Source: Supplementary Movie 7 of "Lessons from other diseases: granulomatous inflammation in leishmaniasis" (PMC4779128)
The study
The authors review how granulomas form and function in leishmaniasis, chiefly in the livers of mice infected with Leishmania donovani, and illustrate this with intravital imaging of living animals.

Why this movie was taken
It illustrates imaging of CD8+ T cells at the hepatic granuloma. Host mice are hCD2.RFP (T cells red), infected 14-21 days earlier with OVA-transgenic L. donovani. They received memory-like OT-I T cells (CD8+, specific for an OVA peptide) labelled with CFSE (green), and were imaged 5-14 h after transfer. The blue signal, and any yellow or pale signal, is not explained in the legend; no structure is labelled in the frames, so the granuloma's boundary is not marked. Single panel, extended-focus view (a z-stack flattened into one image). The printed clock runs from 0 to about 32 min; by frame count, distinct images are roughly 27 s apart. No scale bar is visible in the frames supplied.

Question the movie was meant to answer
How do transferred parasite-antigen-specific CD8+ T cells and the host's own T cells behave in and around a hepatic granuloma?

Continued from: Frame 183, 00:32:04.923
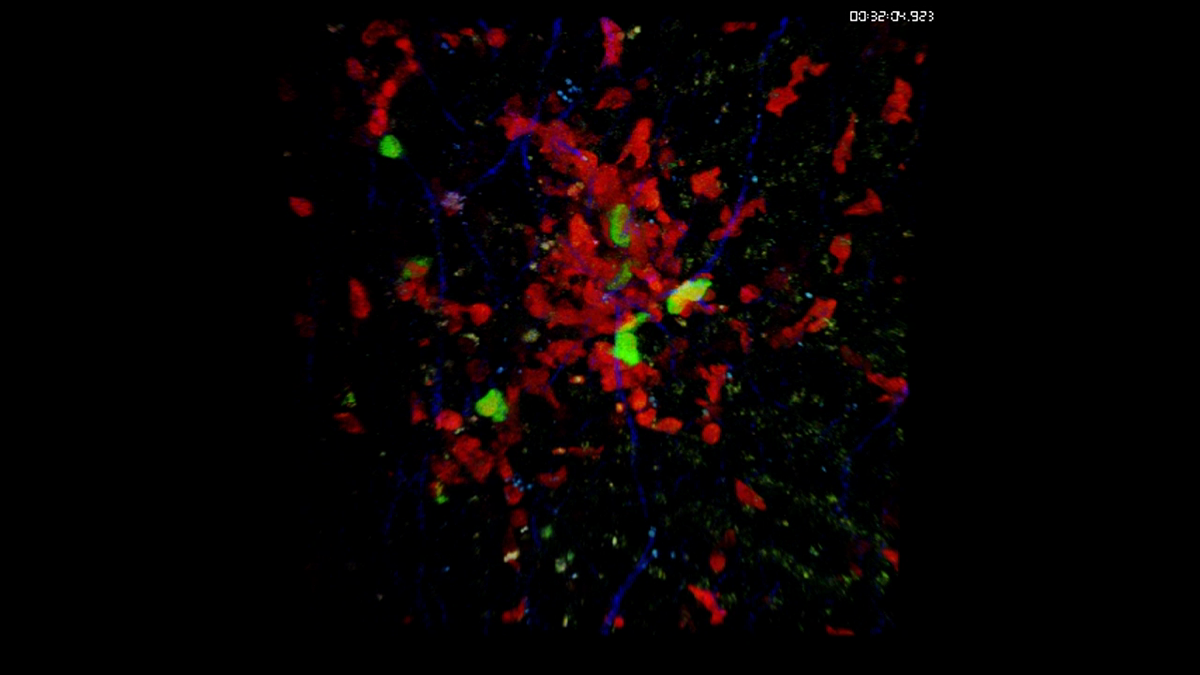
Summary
Host T cells exchange continually with the granuloma, while most OT-I cells probe slowly around their sites. At 0 min, hCD2.RFP cells already form a dense cluster with OT-I cells in and beside it. Host cells detach outward (about 4-5, 9-13 and 17-19 min) and arrive from surrounding liver (15-17 and 22-28 min), crawling two or three cell lengths within minutes. Their contacts are mostly brief.

Measured against fixed tissue marks, the prominent OT-I cells average about a tenth of a cell width per 27 s image, while the fastest host cells cover more than half. The brightest OT-I cell creeps about one cell width outward by 7 min, then stays near its fibre junction, repeatedly rounding, lobing and polarising. The resident OT-I cell is never fully arrested: it creeps over a cell width toward the fibres by 6:42, backs off by 10 min, and ends more than three cell widths from its start. A second OT-I cell probably enters at 22-24 min and edges about two cell widths deeper by 31 min. These shape cycles fit actin-led protrusion and myosin-driven retraction under adhesion or crowding. From other work, infected Kupffer cells present antigen to CD8+ T cells in these granulomas (PMC2837408); presentation is not visible here.

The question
The movie answers the question partly. It shows clearly that host T cells are mobile and move both ways across the cluster's edge (5:21, 12:55, 17:20 and 28:06), and that OT-I cells mostly remain local while actively reshaping (compare 6:42, 12:55, 24:33 and 32:04). It supports entry by at least one OT-I cell. Fibre signal across the field more than doubles over the first 12 min and then holds steady, so early fading is largely a depth shift and later movement less so, though a cell rising from below is not excluded. The movie does not show that antigen holds OT-I cells: infected macrophages and parasites are unlabelled, RFP overlap in flattened depth is not contact, and there are no non-specific CD8+ cells for comparison. In earlier work with those controls, OT-I cells moved more slowly and left granulomas less often when parasites carried OVA (PMC2837408). The granuloma's boundary is also inferred.

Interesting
OT-I cells outside the cluster also stay local: one on its outer flank fades and re-emerges repeatedly at one site and ends within a cell width of its start, although another farther out crawls about two cell widths in six minutes before fading. Infected macrophages outside T-cell clusters exist in this infection (PMC2837408) and might present antigen, or sinusoidal adhesion might suffice. Moderately sure; compare OVA-negative parasites, with infected cells labelled.

One round host T cell below the granuloma stays within a cell width for the first 18 min, while its neighbours move; later, neighbours press against it and it is harder to follow. It could be recognising antigen, resting or dying, so immobility is not unique to OT-I cells. Fairly sure it is one cell, unsure why; test with a calcium or Nur77 reporter and a death marker.

Host T cells sometimes align and crawl along fibres meeting the cluster, and the brightest OT-I cell lingers beside one. The fibres are probably collagen: earlier second-harmonic imaging showed it in these granulomas, with some T cells migrating along it (PMC2837408). Matrix, or an adjacent sinusoid, might guide entry. Moderate confidence on identity, low on guidance; combine second-harmonic imaging, vessel labelling and three-dimensional tracking, then block integrins.

